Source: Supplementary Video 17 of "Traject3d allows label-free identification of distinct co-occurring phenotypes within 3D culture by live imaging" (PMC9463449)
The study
The authors grow human PC3 prostate cancer cells and derived sublines as 3D spheroids, from single cells on a thin layer of extracellular matrix, and film them label-free by phase contrast (IncuCyte, 10x). Software outlines and tracks each object, assigns it at each time point to a lettered state from its size, shape and movement, then groups objects with similar state sequences into 'trajectories'.

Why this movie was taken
It is one of 23 animations, one per trajectory; this is Trajectory 17. Panels, left to right: proportion of each state in 12 h bins (letter height); a map of states with lines for transitions and grey for proportion; phase image of a computer-chosen representative spheroid, its outline coloured by current state (e.g. A red, C yellow, H magenta, K dark blue, M black, N teal); its Area (red), Displacement (green) and DistanceTraveled (blue) against frame number. Images are hourly; the printed clock runs from 1 to 96 hrs. The spheroid's subline and treatment, and the image scale, are not stated.

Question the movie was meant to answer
How do the state, size, shape and movement of spheroids in this group change over time?

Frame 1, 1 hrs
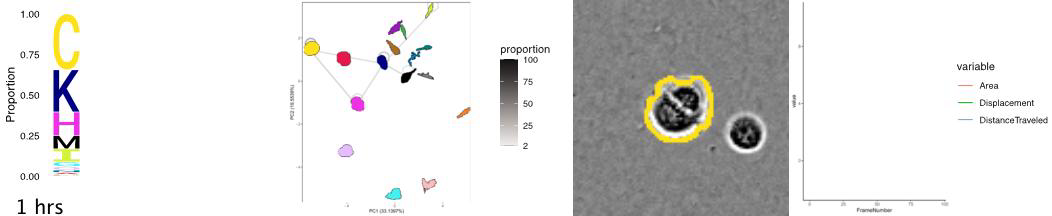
PC3 cells are prostate cancer cells that, in other 3D cultures, divide and stay attached to their daughters, so a single founder can build a multicellular spheroid. Growth, cell-cell adhesion, integrin grip on the matrix and actomyosin contractility together decide whether that spheroid remains a compact ball or sends out protrusions, spreads and moves. This experiment asks how those behaviours are ordered over four days in one group of spheroids, by reducing each outline to a state hour by hour.

At 1 h the representative object already appears to be a doublet: two rounded, phase-dense cells are pressed together, with a bright cleft marking the boundary between them. They may be sisters from a recent division or two cells that settled together; one frame cannot distinguish these. Neither cell has an obvious long protrusion, and the bright halo fits thick, rounded cells that have barely spread on the matrix. The pair is scored as state C, and a separate rounded cell lies nearby, a possible later partner for contact.

The wider group is mixed, with C the most common state, then K and H, and M a smaller share, so these spheroids do not all start alike. Size and movement traces are still empty, so neither growth nor motility can be judged yet.

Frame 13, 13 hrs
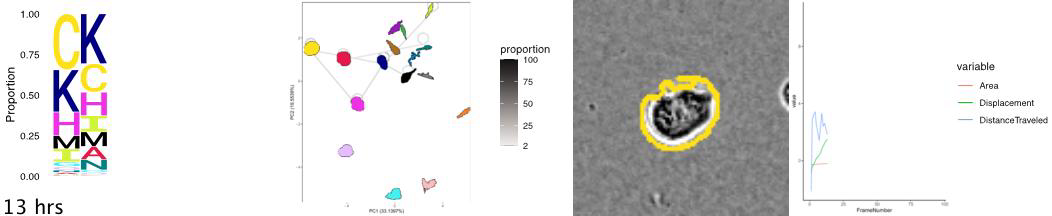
The pair behaves as one cohesive, restless unit: it keeps deforming and begins to travel over the matrix while staying thick and rounded. At 3 h it pushes a blunt lobe toward its neighbour and by 4 h it has pulled it in. It elongates again through 6-10 h, with a slight waist at 9 h that suggests two cells are still present, and is compact once more at 13 h. The outline alternates among C, H and K (K at 6, 8 and 10 h), so these states look reversible here. The bright cleft is lost early, probably as the cells press together or slide over each other. Blunt, quickly withdrawn lobes suggest cortical actomyosin contractility with little lasting matrix grip.

The neighbour stays nearly still while the gap widens, so the possible partner has not been joined: the pair has moved about one of its own starting diameters. Its outlined area is about a quarter larger, from growth, flattening or both. The Area trace barely rises. In another animation of this series that trace stays smooth while two objects join and the outlined area doubles, so the traces probably describe the group, not this pair.

Across the group, Displacement climbs, and K overtakes C in the 12 h bin now starting while A and N become more evident.

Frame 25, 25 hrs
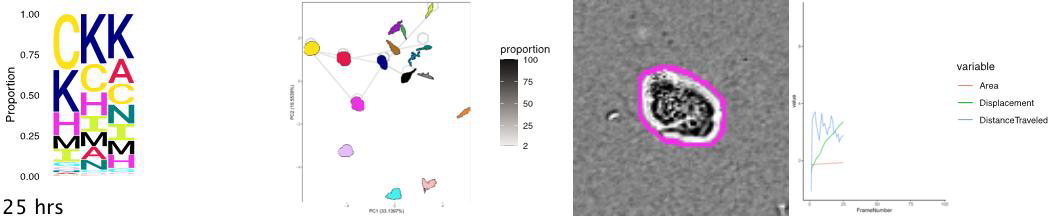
The doublet is becoming a larger, irregular cluster that is probably gaining a third cell, while its cells stay attached and travel together. It has a shallow waist at 14 h and is compact at 15 h; a cleft reappears at 17 h and by 19 h two similar rounded cells are distinct, so the early loss of the cleft was not loss of a cell. At 20 h the cluster opens into a bent chain of three rounded lobes, the first sign of three cells. At 21 h a bright seam sets off a crescent-shaped piece along one side, and a similar seam is present at 25 h. That would fit a division or one cell sliding beneath the others; no mitosis is clearly caught.

At 23 h the cluster extends two blunt lobes at opposite sides, both drawn in by 25 h, again probably contractility outcompeting matrix grip. Its outlined area grows by about another quarter, and it drifts almost two starting diameters over these 12 h, faster than before, so repeated shape change goes with net movement.

The outline is mostly H but turns K when the cluster stretches, at 18, 20 and 24 h, so the switching continues. The group differs: in the bin now starting K still leads, A becomes second and H shrinks.

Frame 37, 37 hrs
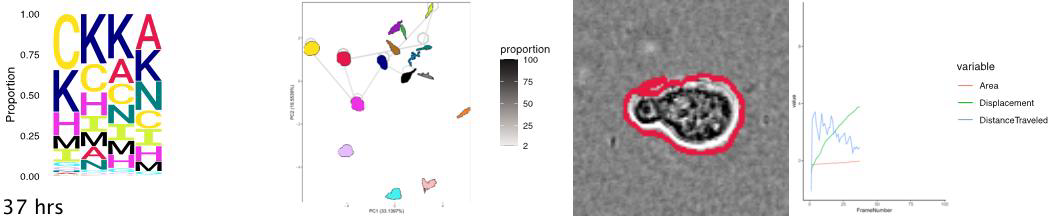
The cluster now looks like at least three cells that rearrange around one another, and one of them is repeatedly pushed out ahead of the rest. It opens into several lobes at 27 h, closes at 28 h, then shows three rounded lobes at 29 h, supporting the third cell suspected earlier, although no division is caught. At 30 h a full rounded cell sits on a short neck at one end; by 31 h it is back in a lobed chain. The cluster pulls into two masses at 33 h, shows another small knob at 34 h, merges into a smoother oblong at 35 h and at 37 h again carries a small rounded knob on a neck. Adhesion probably holds the cells together while cortical contractility lets them slide past each other.

These outpushed cells lie on the side toward which the cluster is travelling, so they may be a leading cell testing the matrix. The cluster moves almost three starting diameters in this interval, its fastest so far, while the group's DistanceTraveled falls; the representative and the group average part company here. Its outlined area rises by nearly a third.

The outline goes from H through K, with A at 28 h and a brief three-lobed state at 29 h, then stays A from 32 h. The group shifts similarly: A leads the bin now starting, ahead of K and a growing N.

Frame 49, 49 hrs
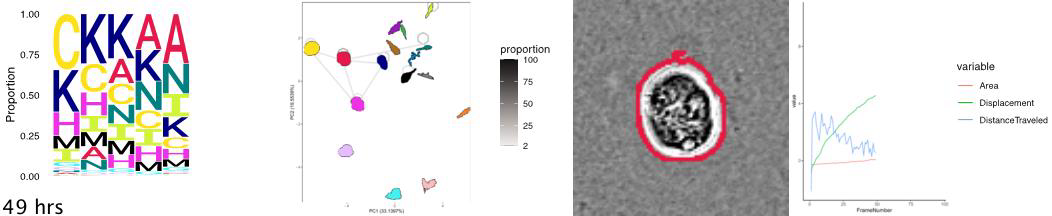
The cluster nearly releases one cell, takes it back, rounds into a compact ball and stops travelling. The knob at 37 h becomes a larger lobe at 38-39 h and is drawn in at 40 h; at 41 h a full-sized rounded cell sits at the end of a narrow neck, again on the forward side, while the rest of the cluster tapers toward it. This favours a cell pushed outward over a bleb. The neck thickens by 42 h and only a blunt corner remains at 43 h, with no loose cell nearby. The compact outline at 43 h has almost the same area as at 40 h, so the cell was probably retained: adhesion held and contractility rounded up the whole. Rounding for mitosis is possible, but no division is seen.

The cluster advances another starting diameter by 41 h, then its centre falls back about half a diameter as the lobe is pulled in, and it stays almost still from 45 h. Elongation and movement are lost together. In other work, PC3 clusters migrate while elongated, and restoring alpha-catenin leaves them rounder and immobile (PMC3554680); whether adhesion changed here is unknown. Internal seams and bright bodies keep changing, suggesting that cells still shuffle inside.

N appears at 41-42 h; the other outlines are A. The group's Displacement still climbs. Across the group, A strengthens its lead, N moves to second and K falls behind I.

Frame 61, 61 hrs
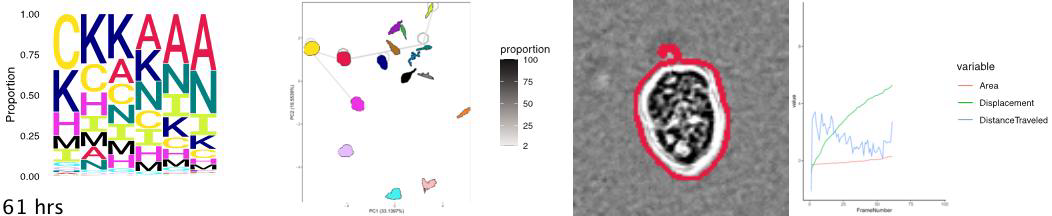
The cluster has moved from repeatedly opening into lobes to holding together as one compact mass. Every outline is A, the longest stable run so far. It is still active: it is rounded at 53 h, flattens along one side at 55 h, pushes out a blunt corner at 57 h that is gone by 59 h, then lengthens into an egg shape at 60-61 h. No cell comes close to leaving, so cohesion and cortical tension probably now outweigh the forces that pushed one out at 41 h.

Inside, rounded bright bodies enlarge and shift, most clearly at 50-56 h, fitting continued cell shuffling, though they could be vacuoles or rounded cells seen through the depth. Individual cells can no longer be counted.

The outlined area rises by roughly a sixth by 60 h, with dips whenever the mass rounds up, consistent with slow growth. The spheroid now deforms almost in place, shifting only a small fraction of its starting diameter. The group's Displacement nevertheless keeps climbing and its DistanceTraveled jumps near 61 h, so other members are still moving. The small tag on the outline at 61 h is the software catching a fixed out-of-focus spot, not a protrusion.

In the group, A and N expand further while K shrinks.

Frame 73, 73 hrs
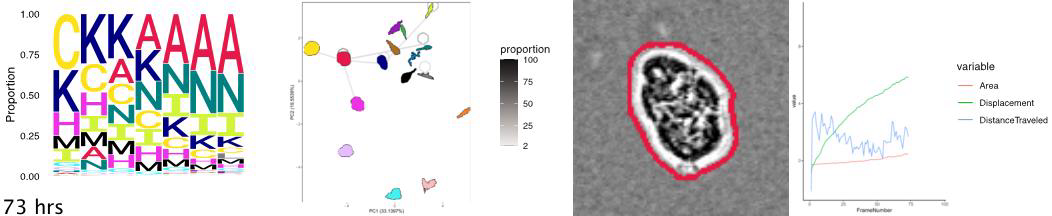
The spheroid keeps growing as one cohesive mass that stays in place, while its cells probably rearrange inside. It lengthens and pinches slightly on one side at 62 h, rounds up by 63 h and stays compact to 67 h. At 69 h a small rounded knob bulges at one end and at 70 h a blunt lobe bulges at the opposite end; the first end is a tapered shoulder at 71 h and both are absorbed into a smooth oval by 73 h. This echoes the near-releases at 30 and 41 h, but no narrow neck forms, so adhesion probably holds a protruding cell, or large bleb, more firmly.

Bright branching seams from 68 h divide the interior into several domains, suggesting more than the three cells seen earlier. The outlined area rises by about a third between 63 and 73 h, so division is likely, though none is caught. The thick halo and absence of long protrusions argue against spreading.

The spheroid shifts by less than half its starting diameter, and changing shape explains part of that. The raised, erratic DistanceTraveled and climbing Displacement therefore report the group rather than a renewed drift here. Every outline is A, while A and N together still dominate the group, much as in the previous bin.

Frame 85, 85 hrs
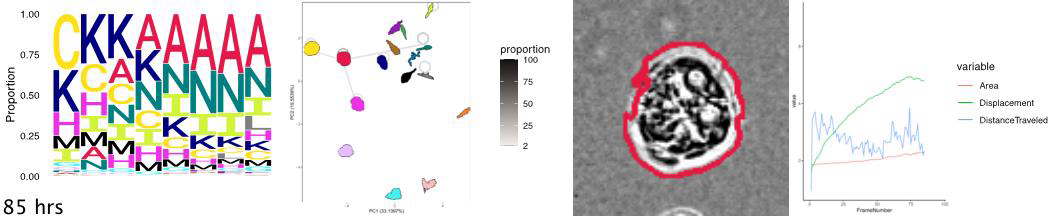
The spheroid is still cohesive and stationary, but its edge is becoming active. It rounds up by 75-77 h; at 78 h a deep cleft sets off a smooth, lens-shaped cell on one side, which no longer stands out by 80 h, another sign of cells sliding within the mass. At 79 h two short, dark spikes project from one flank and have largely gone by 80 h. By 81 h the outline on that side is ragged, and at 82-83 h a thin, layered fringe borders a different flank, where the halo is broken. The fringe has mostly gone by 85 h. These are probably short-lived, thin protrusions probing the matrix, the first hint against the earlier picture of a purely non-spreading mass. Blebs or shed debris remain possible, and the jagged outline may exaggerate them.

Inside, large rounded bodies stand out at 82-85 h, much like those at 50-56 h: perhaps rounded cells, vacuoles or small fluid-filled spaces. No division is evident. The outlined area rises by about a tenth.

The body hardly moves, so the edge activity begins long after this spheroid stopped drifting. Displacement flattens and dips from about 75 h, and DistanceTraveled falls, in the group as a whole.

Every outline remains A. Across the group, A still leads, but N shrinks while L and H gain, so the late population is diversifying.

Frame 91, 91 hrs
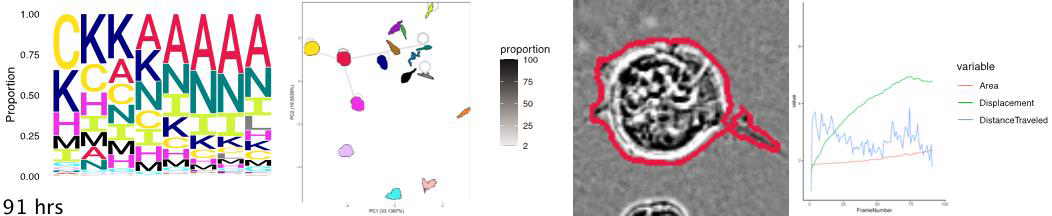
The spheroid has gone from short-lived edge probing to sending out a long, thin protrusion, the clearest sign yet of outward extension. It is smooth and round at 86 h, then small dark projections appear on opposite flanks at 87 h; one has gone by 88 h and the other is only a short point by then. At 89 h the outline on that flank reaches out to a fixed out-of-focus background spot, so its tag there is not cell material. At 90 h a stub breaks the halo on the opposite side, with a dark speck just beyond it, and by 91 h a dark, tapered spindle reaches roughly half a spheroid diameter from there. A short spike also projects on the other side. Extension within an hour probably means actin- and microtubule-supported growth gripping the matrix. A thin cell crawling out, or an adhering fragment, remains possible, and persistence is untested.

The main body stays round, so cohesion and cortical tension still dominate. Branching seams keep changing, fitting continued internal rearrangement, with no clear division. Measured against fixed marks in the background, the body stays put: the protrusion is not yet pulling the mass along. The outline remains A, so this state label does not capture the new protrusion.

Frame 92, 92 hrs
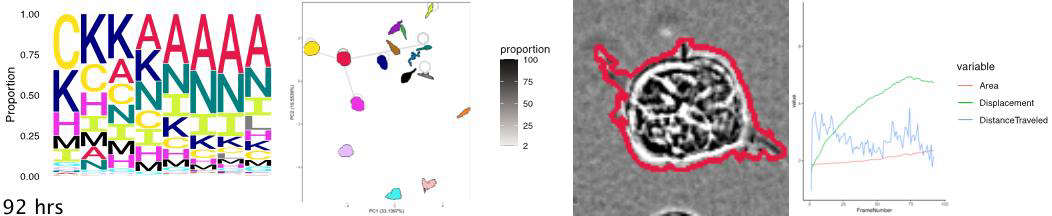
The spheroid is now anchoring or probing on more than one side, and the protrusion seen an hour ago has lasted. The spindle still projects from the same flank, but its thin neck has become a broad, tapered base, and the body beside it is drawn into a corner. That continuity favours an extension of a cell still in the spheroid, gripping matrix and bearing tension, over a stuck fragment, though a cell beginning to crawl out remains possible. A short, dark spike breaks the halo on another flank. The thin, jagged extension outlined roughly opposite the spindle runs out to a fixed out-of-focus background spot and contains no dark cell body, so most of it is probably an outline error and it should not count as a second anchor.

The body changes from round to more angular, and bright seams separate clearer domains, probably as cells shift or pull against one another; no division is evident. The body stays in place, so the spindle's pull, if any, is not moving the mass. The outline remains A, so the state still misses this protrusive activity.

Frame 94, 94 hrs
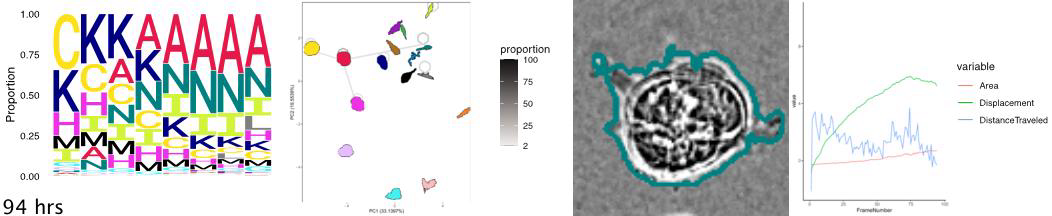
The spheroid is being stretched and then recovering, while its protrusions turn over within an hour or so. At 93 h the body lengthens into an oval and the spindle is reduced to a short, blunt fringe. By 94 h the body is round again and a narrow, curved extension projects from nearly the same flank. The grip there therefore looks renewed rather than steadily held, weakening my earlier idea of a lasting anchor. Traction followed by cortical recoil would explain this, though cells rearranging inside could also lengthen the mass.

On the opposite flank, the outline at 93 h still only reaches toward the background spot, but at 94 h a distinct dark stub projects from the body within it, so a real extension has probably now formed there. A thin layered fringe also borders the body between the two.

The state switches from A to N, as it did when the cluster was stretched at 41-42 h. Here the outline spans background between projections and out to the spot, so the label may reflect the distorted outline as much as the cells. The body itself does not travel.

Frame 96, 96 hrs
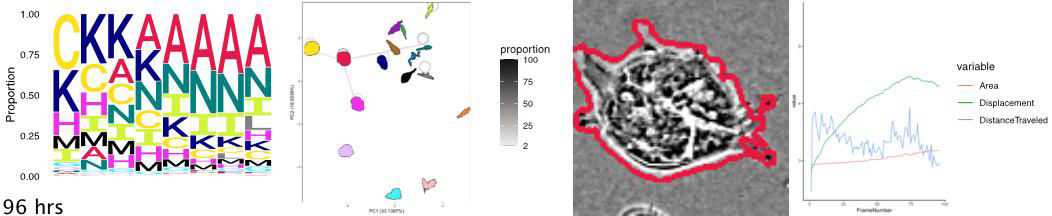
The spheroid ends the movie pulled out between two protruding poles, still as one mass. At 95 h the flank between the poles loses its smooth halo and becomes a ragged fringe, probably thin, ruffling or blebbing cell edge. By 96 h that fringe has largely smoothed and the body is drawn into a lemon shape. The dark stub has become a broad, tapered extension continuous with the body, confirming it is cell material, while the opposite pole tapers into short, forked projections. Bright, branching seams converge toward that pole, as if cells there are being drawn into line, though no division or escape is seen.

Both poles carry an extension at 94 and 96 h, though the stub's side is faint at 95 h, which restores some support for anchoring. The mass shows no sustained travel, as opposed traction would predict, but it had already been stationary for about 50 h before these protrusions, so the lack of movement is not evidence of opposing pulls.

The outline is N at 95 h and returns to A at 96 h while plainly protrusive, so neither label tracks the protrusions reliably. Overall, this spheroid alternated among C, H and K, then settled into A; it travelled while small and lobed, stopped when it rounded up near 45 h, and kept growing before it began to protrude.

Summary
PC3 cells here form a small cohesive cluster whose shape probably reflects adhesion, cortical contractility and matrix grip working against one another. At 1 h the object is a rounded doublet. Until about 41 h it throws out and withdraws blunt lobes while travelling as a unit, ending about six of its starting diameters away. Three lobes appear at 20 and 29 h. At 30 and 41 h one cell nearly leaves on a neck, on the forward side; by 31 and 43 h the cluster has apparently taken it back. From about 44 h it is mostly a compact ball that stays put, bulging briefly, while its seams keep changing. Its outlined area, halo included, reaches about 3.6 times the starting value by 90 h; division probably contributes, though none was caught. Thin spikes appear at 79 h, a long spindle at 91 h, and by 96 h the body is drawn between two protruding poles. Opposed traction is plausible, but forces were not measured. No cell visibly escapes.

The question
The movie answers this partly. Across the group, C leads the first 12 h bin, K the next two, and A from 37 h onward, with N second from 49 h and L and H gaining late. The representative follows a similar course: C, H and K alternating to 31 h, then A, with brief N at 41-42 and 94-95 h. Its shape goes from lobed to compact to protrusive. The plotted traces probably describe the group: in another animation of this series Area stays smooth while the outlined area doubles. The group's Area rises slowly; Displacement climbs to about 75 h, then slips; DistanceTraveled falls, rebounds around 55-75 h, then falls again. The representative departs from this, moving fastest at about 25-41 h and hardly at all after 45 h. A covers both the smooth 73 h and spiky 96 h bodies, and several late outline tags follow fixed background spots rather than cells.

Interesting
First, travel ends just as the cluster retrieves its forward cell and rounds up, at about 41-45 h, over 30 h before the first spikes. Movement may depend on an elongated cluster with a leading cell. In other work PC3 clusters migrate while elongated, and restoring alpha-catenin makes them rounder and immobile (PMC3554680). The order is clear, the cause uncertain. Mosaic labels to identify the forward cell, with α-catenin or myosin II perturbation, would test it across many spheroids aligned to rounding.

Second, the cell pushed out at 41 h seems to be recovered by 43 h, since the compact outline is the same size before and after, and the bulges at 69-70 h form no neck. Cohesion may strengthen as the cluster grows. I am moderately sure of the retrieval, less of the strengthening. Nuclear and membrane labels would track the cell, and weakening adhesion molecules should raise escape.

Third, large rounded bodies come and go inside, clearest at 50-56 and 82-85 h. They could be rounded cells, vacuoles or early fluid spaces; confidence is low. Confocal imaging with nuclear, actin and polarity markers, plus a death dye, would separate these.

